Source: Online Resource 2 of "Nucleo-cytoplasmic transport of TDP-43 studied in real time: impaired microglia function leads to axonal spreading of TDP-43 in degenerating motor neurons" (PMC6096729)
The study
The authors express fluorescently tagged human TDP-43, a protein that forms deposits in ALS and FTLD, in single spinal motor neurons of living zebrafish larvae (3-5 days old). They injure a chosen neuron with a 405 nm (UV) laser and follow the cell and its TDP-43 by confocal microscopy.

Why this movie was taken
It belongs to the experiments on larvae whose microglia have not been depleted. Green is eGFP fused to wild-type human TDP-43, driven in motor neurons by the mnx1 promoter. Red is membrane-targeted mCherry-CAAX in macrophages/microglia (mpeg1:Gal4; UAS:mCherry-CAAX). A drawn white outline labelled "Nucleus" marks the neuron's nucleus at the start. Single panel, labelled "Post-UV"; the printed clock runs from 0h00m to 2h07m, with frames roughly 4 min apart (estimated from the clock and the number of distinct frames). Scale bar 10 µm.

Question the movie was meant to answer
After a single motor neuron is injured, how do nearby microglia behave, if they respond at all, and what becomes of the neuron's TDP-43 signal?

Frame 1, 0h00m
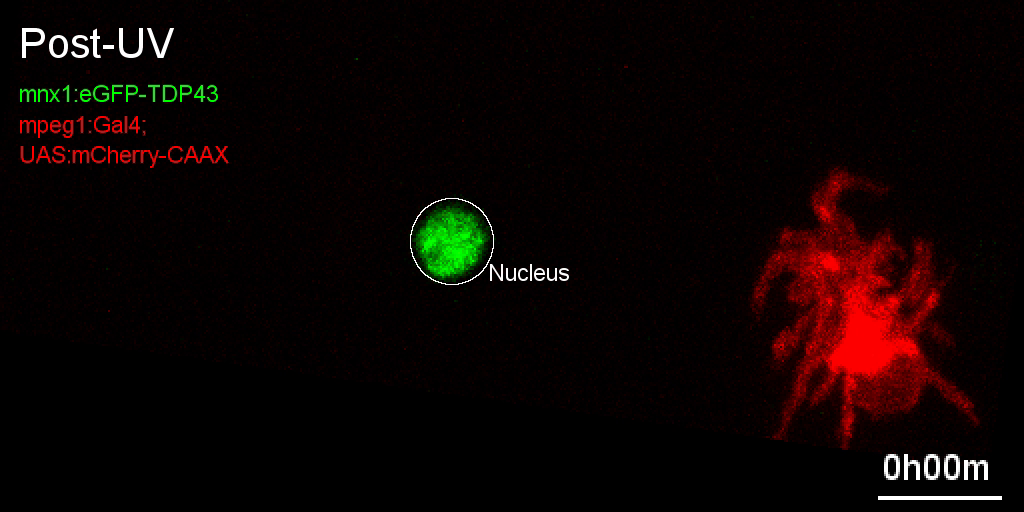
This is the spinal cord of a living zebrafish larva, where one motor neuron and a nearby microglial cell are about to reveal how they interact after injury. TDP-43 is an RNA-binding protein that shuttles between nucleus and cytoplasm but normally resides mostly in the nucleus, where it regulates splicing; in ALS and FTLD it is lost from the nucleus and deposits in the cytoplasm. Microglia, the resident phagocytes, survey neural tissue with motile processes and, in other injury models, follow cues such as ATP from damaged cells, then engulf debris. The experiment asks whether this cell responds, and where the dying or stressed neuron's TDP-43 goes.

The laser has already struck, yet the neuron still holds its eGFP-TDP-43 inside a compact nucleus about 5.5 µm across. The signal is mottled, perhaps because TDP-43 is sparse in nucleoli, and none is detectable in the soma or axon, so no leakage or redistribution is evident yet. The mCherry-CAAX membrane marker shows a branched microglial cell, its processes reaching in several directions without a clear bias toward the neuron. A dim rounded compartment beside its body could be a phagocytic vacuole or a membrane sheet. Its nearest processes end roughly 20 µm from the nucleus, so there is no visible contact.

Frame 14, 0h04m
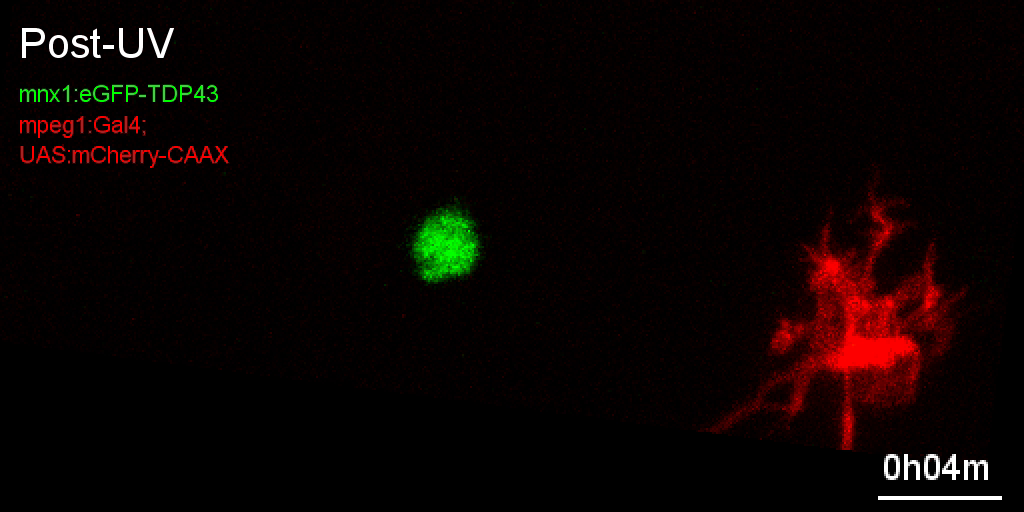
The microglial cell is rebuilding its arbor quickly, but its body has not moved toward the injured neuron. Over about four minutes, mCherry-CAAX shows the broad, curved processes on its neuron-facing side retracting and thinner, jagged ones appearing above the body. The process opposite the neuron has withdrawn, while one on the neuron's side now reaches roughly 6 µm farther sideways. This turnover probably reflects actin-driven extension and retraction, at about the pace of ordinary microglial surveillance in other studies. An early response to an injury signal such as ATP is possible, but the gap to the nucleus remains at least 20 µm. The rounded compartment persists with a more angular edge, so it may be a flexible membrane sheet, though a deforming vacuole is not excluded.

The neuron still retains eGFP-TDP-43 in its nucleus, with no visible spread into the soma or axon. The slightly more compact, angular signal could be early shrinkage or a small focal shift.

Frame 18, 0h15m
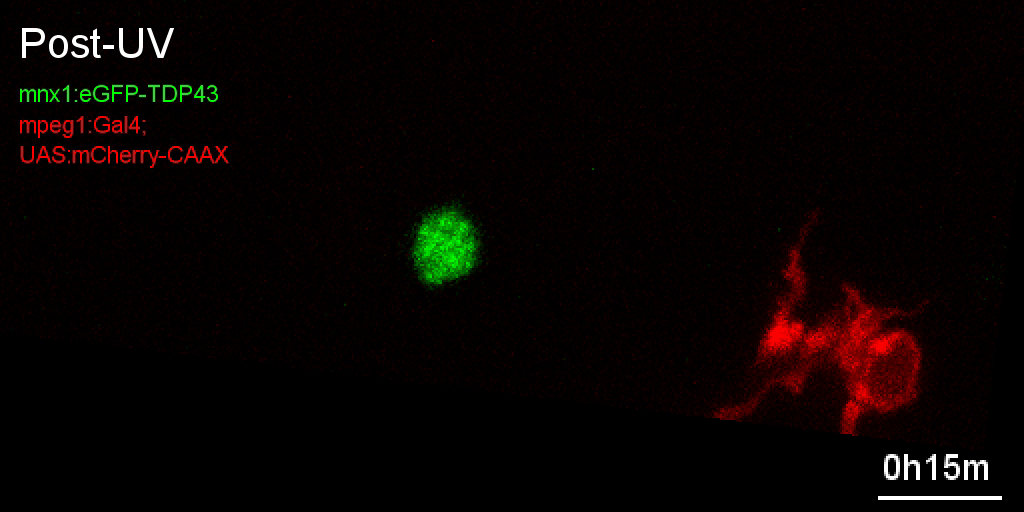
The microglial cell is trading its bushy arbor for fewer, coarser processes, with some shift of membrane to its neuron-facing side. Most fine branches above the body withdraw. One long process sweeps away from the neuron by 0h08m and is gone by 0h11m. A small knob on the neuron's side, by contrast, thickens and persists, and between 0h11m and 0h15m it sends out a process about 10 µm long, or roughly 2.5 µm/min. That process climbs alongside the neuron rather than toward it, and the gap remains over 20 µm, so this could be early polarisation or still ordinary surveillance.

The rounded compartment now shows a clear mCherry-CAAX rim around a dim interior 5–6 µm across. This weakens my membrane-sheet reading and favours a large vacuole or the cell body itself, outlined by its plasma membrane. It contains no visible eGFP, so it holds no detectable TDP-43.

The neuron's nuclear eGFP-TDP-43 is essentially unchanged, so the earlier hint of shrinkage has not progressed.

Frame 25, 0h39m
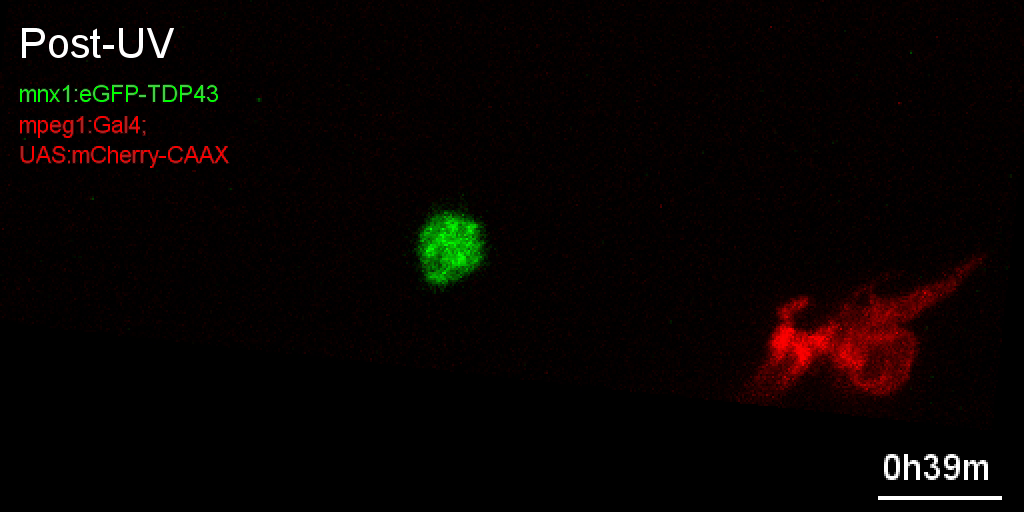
The microglial cell is still probing its surroundings rather than committing to the injured neuron. By 0h19m it has withdrawn the process that climbed alongside the neuron, which weakens my suggestion of early polarisation. By 0h23m, mCherry-CAAX shows a new process about 7 µm long, extending toward the neuron's side and ending roughly 17 µm from its nucleus. The process shortens, re-extends from a broader base by 0h30m, then withdraws by 0h39m as a stout process extends about 9 µm the opposite way. The repeated reach could be a weak response to a damage cue such as ATP, but its reversal fits surveillance equally well. The cell body stays in place, although processes beyond the imaged edge cannot be followed.

The rounded compartment narrows inside a thicker rim at 0h39m, perhaps because the cell is reshaping or has shifted in focus. It remains without visible eGFP. The neuron still holds its eGFP-TDP-43 in the nucleus, with no detectable spread or loss nearly 40 minutes into recording.

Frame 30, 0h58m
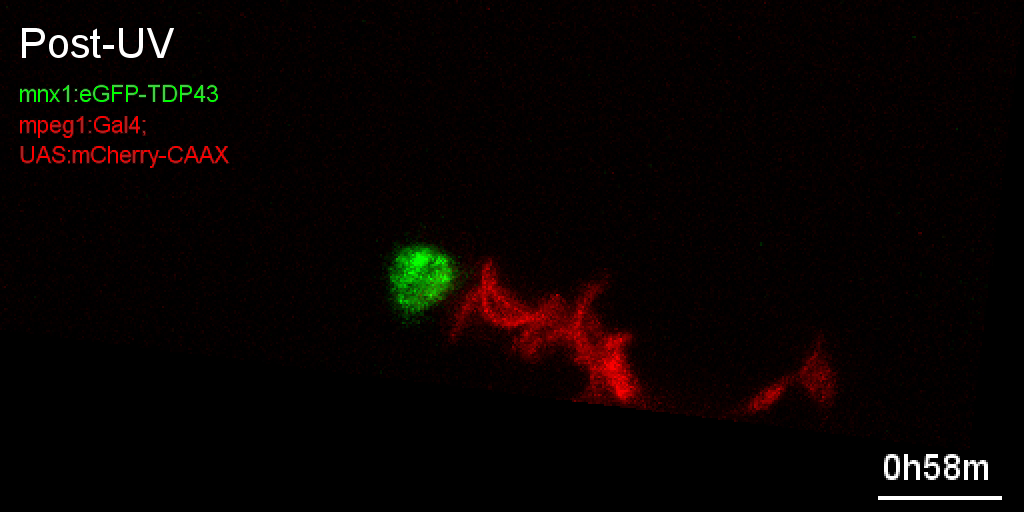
Microglial membrane makes a fast, directed approach to the injured neuron just as the neuron's TDP-43 first rearranges. From 0h44m the original cell has lost its long process pointing away from the neuron and its rounded compartment, and the remaining mCherry-CAAX gathers at the edge of the imaged tissue, so its body has probably slid out of view. At 0h53m a short process lies about 11 µm from the nucleus. By 0h58m a thick, forked arm comes within about 1–2 µm, its faintest edge overlapping the nuclear margin, an advance of roughly 2 µm/min. Motile microglia in uninjured zebrafish cord average 1.5 µm/min (PMC4553390), so direction more than speed suggests recruitment, perhaps by a damage cue such as ATP. A second microglial cell remains possible, since any link to the remnant runs outside the imaged area.

At 0h53m, before visible contact, eGFP-TDP-43 gathers into one bright focus about 1.5 µm wide, its domain narrows by nearly a tenth, and a faint fringe appears past one edge. The focus stands out further at 0h58m. This may be condensation in a collapsing nucleus with slight leakage, though refocusing could contribute. The nucleus and the remnant shift together, so the neuron itself has not migrated.

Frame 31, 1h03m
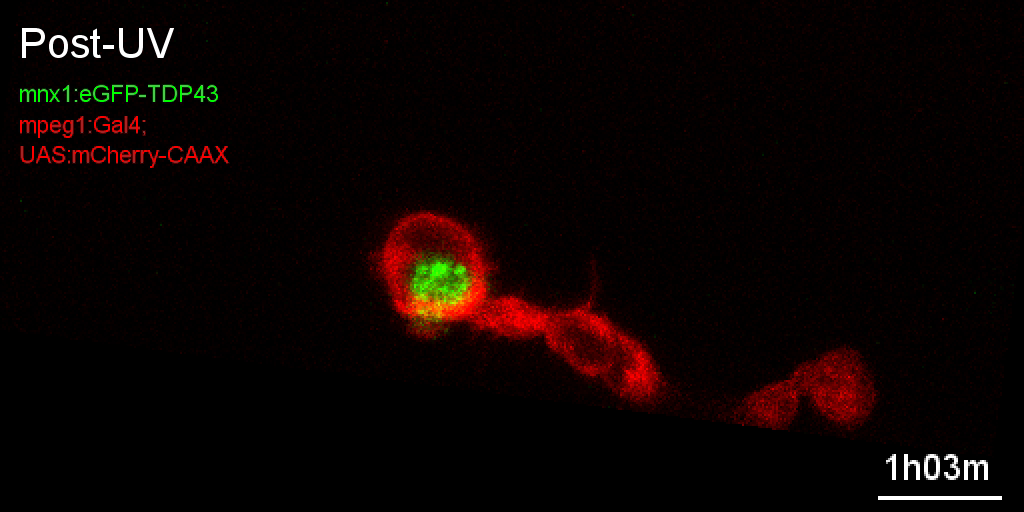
The microglial cell has gone from contact to apparent engulfment in about five minutes. Its forked tip has become a smooth mCherry-CAAX cup, roughly 9 µm across, that encircles the neuron's nucleus and a dim space beside it, probably the unlabelled soma, though part of the microglial body is possible. This looks like a phagocytic cup, in which actin pushes membrane around a target after receptors recognise "eat-me" signals such as phosphatidylserine. A complete ring does not prove the cup has sealed, since membrane above or below the neuron could look similar.

A thick stalk joins the cup to a swelling with a dim oval interior, perhaps the microglial cell body, which would favour translocation. The more distant membrane has rounded into two lobes, but its link to this cell remains unclear.

The neuron's eGFP-TDP-43 is still bright and keeps the focus that formed before contact, now with further clumps, and has shifted 1–2 µm toward the stalk, perhaps as the nucleus condenses and is pulled. Some overlaps the cup's base, with a faint haze just beyond, which may be slight leakage or optical overlap. The cup thus closes on a nucleus whose TDP-43 has already begun to rearrange but not to disappear.

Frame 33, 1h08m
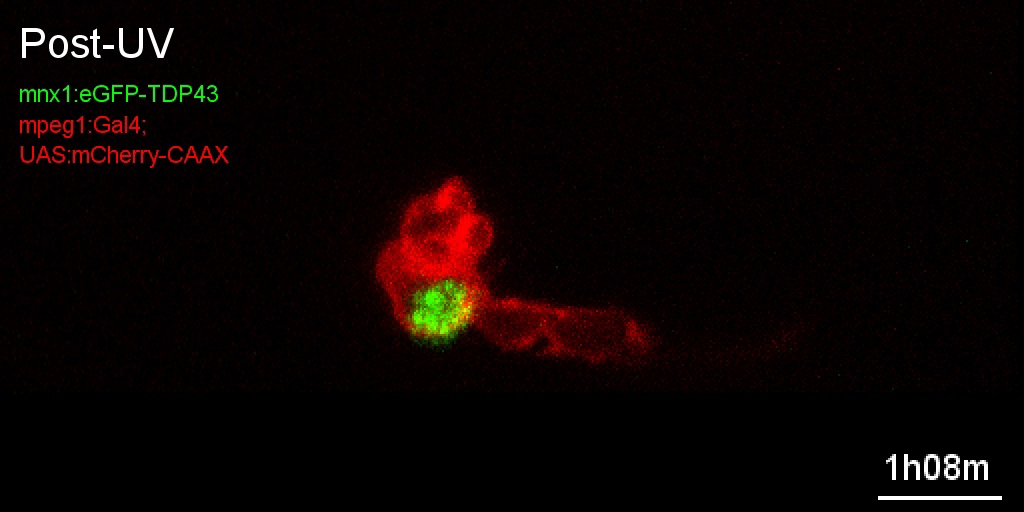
The microglial cell is shifting more of itself onto the neuron and remodelling its cup. The smooth ring is replaced by a lobed mass of mCherry-CAAX membrane that bulges about 3 µm past the old rim and holds several dim compartments roughly 2–4 µm across. These may be phagosomes taking in the unlabelled soma piecemeal, or folded ruffles, and none contains visible eGFP. The stalk has widened into a thin-walled, chambered sleeve, while the distant lobes have dimmed to a faint streak in line with it. The streak still reaches about 27 µm from the nucleus, so the trailing end is probably mostly out of focus rather than drawn in, and its alignment with the stalk favours one stretched cell.

The neuron's eGFP-TDP-43 remains bright and clumped, about 5 µm across, but now sits at the base of the mass, bordered by membrane on its flanks and overlapping it on the stalk side. Some extends beyond the membrane, so my apparent ring was probably not a sealed phagosome. TDP-43 is not yet visibly lost or fragmented.

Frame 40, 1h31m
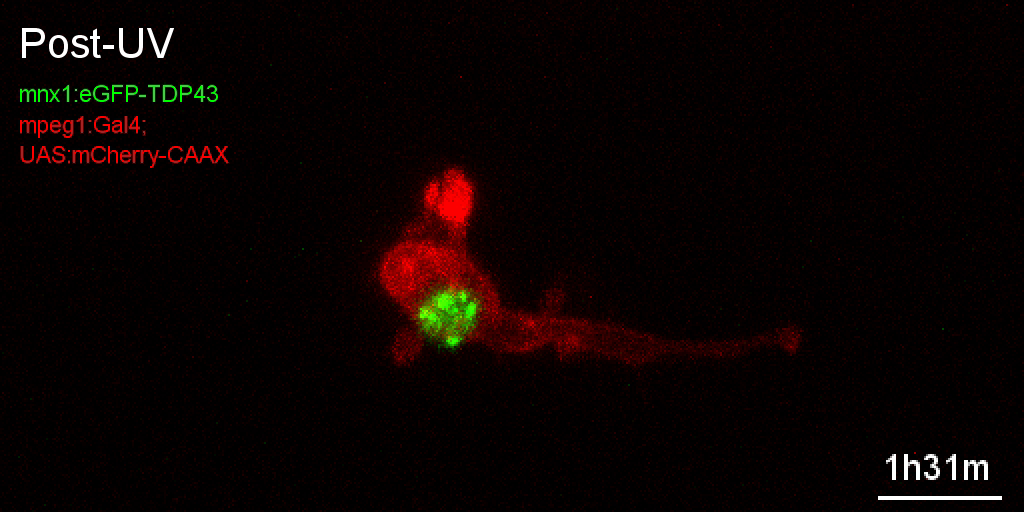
The microglial cell now holds the neuron in a sustained grip while TDP-43 sharpens into clumps and its domain keeps shrinking. Thin mCherry-CAAX membrane surrounds almost all of the eGFP-TDP-43 by 1h16m to 1h24m, but from 1h28m its lower edge is barely covered again, so complete internalisation is unproven. Side processes remain dynamic: a stout one beside the stalk appears at 1h12m and is gone by 1h16m. The lobed mass resolves into a rounded compartment against the nucleus, perhaps the microglial body, and a dense knob about 4 µm wide on a narrow neck, perhaps folded membrane or a packed phagosome; neither contains clear eGFP.

TDP-43 forms increasingly distinct puncta with dimmer gaps from 1h20m to 1h24m, within a domain that narrows from about 4.9 to 4.6 µm. This probably reflects continuing nuclear collapse or TDP-43 condensation, possibly early digestion, though refocusing may sharpen it. The eGFP also fades gradually, as bleaching could explain.

A continuous tail reaches about 26 µm from the nucleus, which strengthens the one-cell reading.

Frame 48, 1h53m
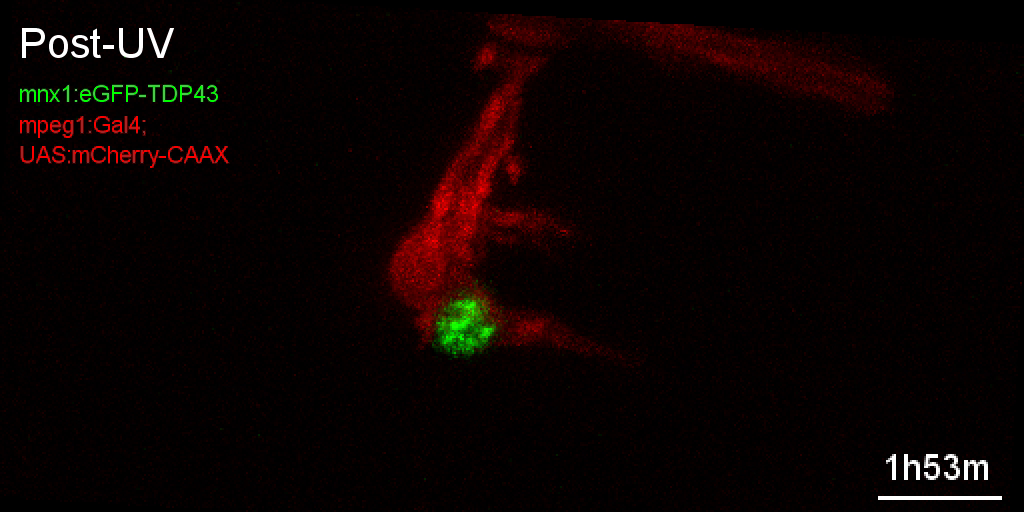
The microglial cell reverses its polarity across the injured neuron and loosens its grip, withdrawing its old tail and growing a new arm while membrane leaves much of the nucleus. Along the tail, mCherry-CAAX membrane throws out ragged sheets and spikes at 1h35m to 1h39m, forks, then shortens to about 10 µm from the nucleus by 1h49m. On the opposite side, a fan narrows to one process that lengthens quickly after 1h46m, reaching at least 22 µm. Local actin growth at one end and contraction at the other would explain this exchange, perhaps a search for more debris or the start of departure. The long strand meeting the arm at 1h53m could be its branch or another cell, since it emerges from the image edge.

The dense knob stretches and merges into the arm, favouring folded membrane over a packed phagosome.

Membrane signal over the nucleus falls by about 60%, more than the cell's overall dimming, and the lower rim is bare from 1h35m. This resembles an aborted cup; in the zebrafish tectum about 40% of microglial cups fail to close (PMC9674339). eGFP-TDP-43 remains punctate and round but has narrowed further, to about 4.3 µm, with none clearly inside the microglial cell, which weakens the early-digestion idea.

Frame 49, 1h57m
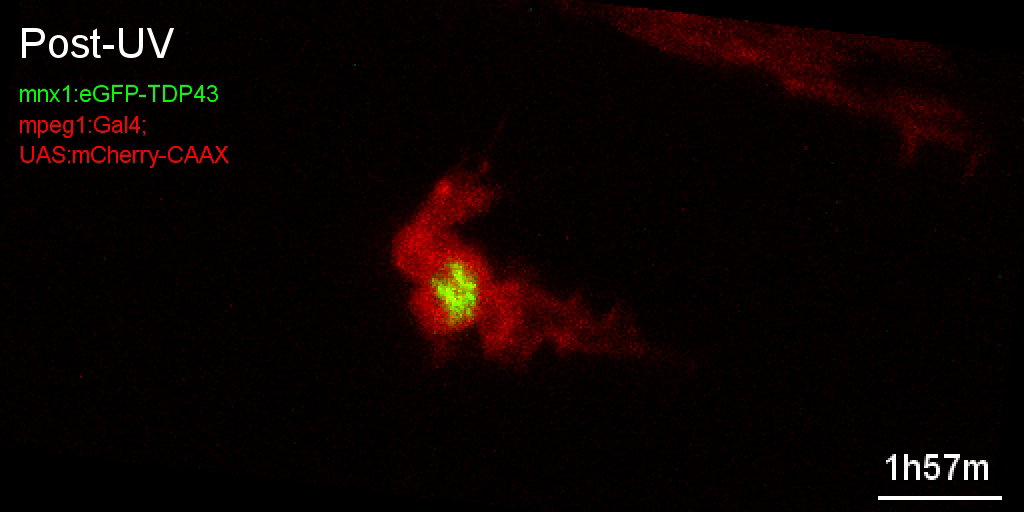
The microglial cell drops its attempt at a new direction and closes around the neuron's TDP-43, the most complete enclosure so far. The arm that had reached at least 22 µm shrinks to about 10 µm, leaving a fine thread like a retraction fibre, while the opposite process spreads into a broad, ruffled sheet. Contraction has probably overtaken adhesion in the arm as actin drives the sheet, which weakens my suggestion of departure.

mCherry-CAAX now borders the eGFP-TDP-43 on every side, including the formerly bare lower edge, and overlaps it throughout. The domain narrows to about 3.5–4 by 5 µm, with its clumps merged but still bright. This fits a collapsing nucleus being drawn into a phagosome, although a focal shift could mimic both changes and sealing remains unproven. No eGFP is visible elsewhere in the microglial cell, so dispersal or digestion is not yet evident.

The distant strand persists without a visible link and has forked processes of its own, favouring a second cell over a branch.

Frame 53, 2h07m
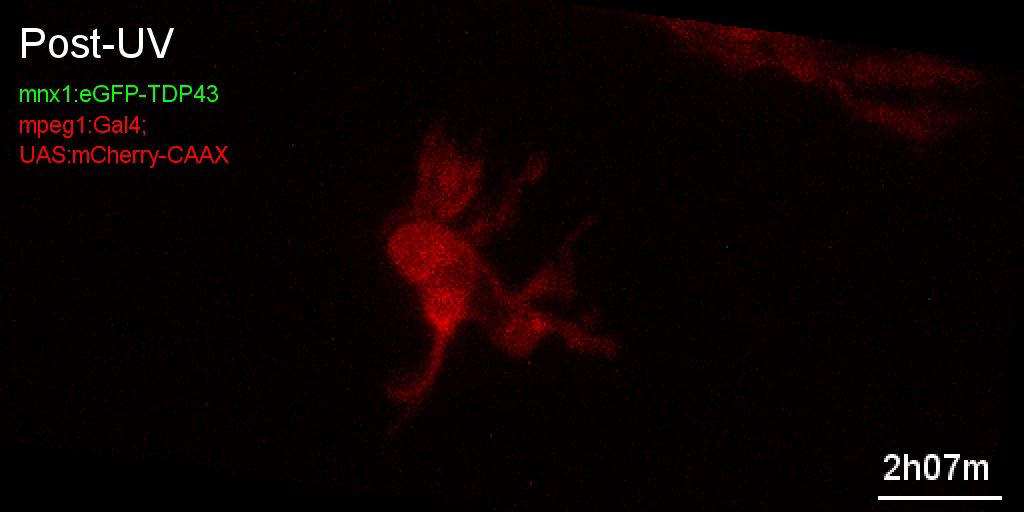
The neuron's TDP-43 signal collapses almost as soon as the microglial cell has enclosed it. Bright eGFP-TDP-43 at 1h57m falls to about 1% by 2h00m, leaving only faint specks inside the microglial body where the nucleus lay; these are essentially gone by 2h04m, and the signal has not returned by 2h07m. So abrupt a loss, against the earlier slow fade, makes bleaching or slow digestion unlikely. Phagosome sealing and acidification could quench eGFP and leave TDP-43 present but unseen. EGFP still glows weakly near pH 6 (PMC4207750), however, so this would need strong acidification, perhaps with proteolysis. The mCherry-CAAX cannot report this, because its membrane anchor faces the microglial cytosol, not the phagosome interior. Nuclear rupture with rapid dilution, or movement out of focus, remains possible, although the microglial membrane at the site stays sharp. The specks suggest uptake but are too faint to prove it, and none appear in the surroundings, so this movie shows no visible spread.

The microglial body becomes smooth and compact, and a dense knot about 3 µm wide near the lost nucleus may be a shrinking phagosome. The cell then re-branches: a thin process grows to about 10 µm beyond the neuron, new lobes sprout opposite by 2h07m, and the ruffled sheet resolves into branches, consistent with renewed surveillance. Prolonged contact thus ended in apparent clearance after all.

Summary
Microglia survey spinal cord tissue with actin-driven processes and, in other injury models, follow damage cues and engulf dying cells. Here, after UV injury, the neuron kept eGFP-TDP-43 in its nucleus while a microglial cell, initially about 20 µm away, repeatedly extended and withdrew processes without commitment (0h00m–0h39m). At 0h53m, with visible microglial membrane still about 11 µm away, TDP-43 gathered into a bright focus and its domain began to shrink. By 0h58m microglial membrane had reached the neuron, and by 1h03m it formed a cup around the nucleus and a dim neighbouring space, probably the soma. The cup was remodelled, covered the nucleus almost fully by 1h16m–1h24m, then loosened until 1h53m as the microglial cell withdrew its tail and extended an opposite arm. TDP-43 meanwhile formed distinct puncta in a domain that shrank from about 5.4 to 4.3 µm. At 1h57m membrane closed around it on all sides. The eGFP fell to about 1% by 2h00m. By 2h07m the microglial cell had branched again, probably resuming surveillance.

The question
Partly answered. A microglial cell reached the injured neuron after about an hour (0h58m), wrapped it (1h03m), held it for nearly an hour with a looser phase, and apparently enclosed it (1h57m). TDP-43 stayed mainly nuclear, with at most a faint fringe, became compact and clumped, then almost vanished between 1h57m and 2h00m, with no visible spread to the axon or surroundings. Loss directly following the fullest enclosure, with faint specks left inside the microglial body, supports phagocytic uptake. The movie does not prove it: phagosome sealing is unresolved, and quenching, rupture or focal drift could hide TDP-43. Contact alone is not enough: in another movie of the study (Online Resource 3), a microglial cell reached a UV-stressed neuron within half an hour, stayed over two hours and left with the eGFP still bright. One neuron without an uninjured comparison also cannot show that injury caused recruitment or that clearance required microglia.

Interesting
1. The microglial cell surveyed for about 40–50 minutes, then approached within minutes, just as nuclear TDP-43 rearranged. The neuron may begin releasing ATP or exposing phosphatidylserine only at a threshold of damage. Timing is clear, cause uncertain, and the body was partly out of view. Test with ATP and annexin V reporters, P2Y12 blockade and uninjured neurons.

2. The microglial cell loosened its first cup around a bright nucleus, yet the eGFP vanished within about four minutes of a second, fuller enclosure. The first may have been an aborted cup and the second may have sealed and acidified, with TDP-43 persisting unseen. Moderate confidence for enclosure, low for acidification. Test with an acid-resistant TDP-43 tag, a pH sensor, bafilomycin and full z-stacks.

3. Nuclear TDP-43 became compact and clumpy from 0h53m, before visible contact, which argues against microglial compression as the trigger. Nuclear collapse or condensation within the neuron is likelier; the change is fairly clear, the mechanism is not, and focus may contribute. In Online Resource 4 the injured neuron instead swelled and TDP-43 spread into its soma, so the mode of degeneration may vary. Test with a histone marker, FRAP, an unrelated nuclear eGFP and microglia-depleted larvae.

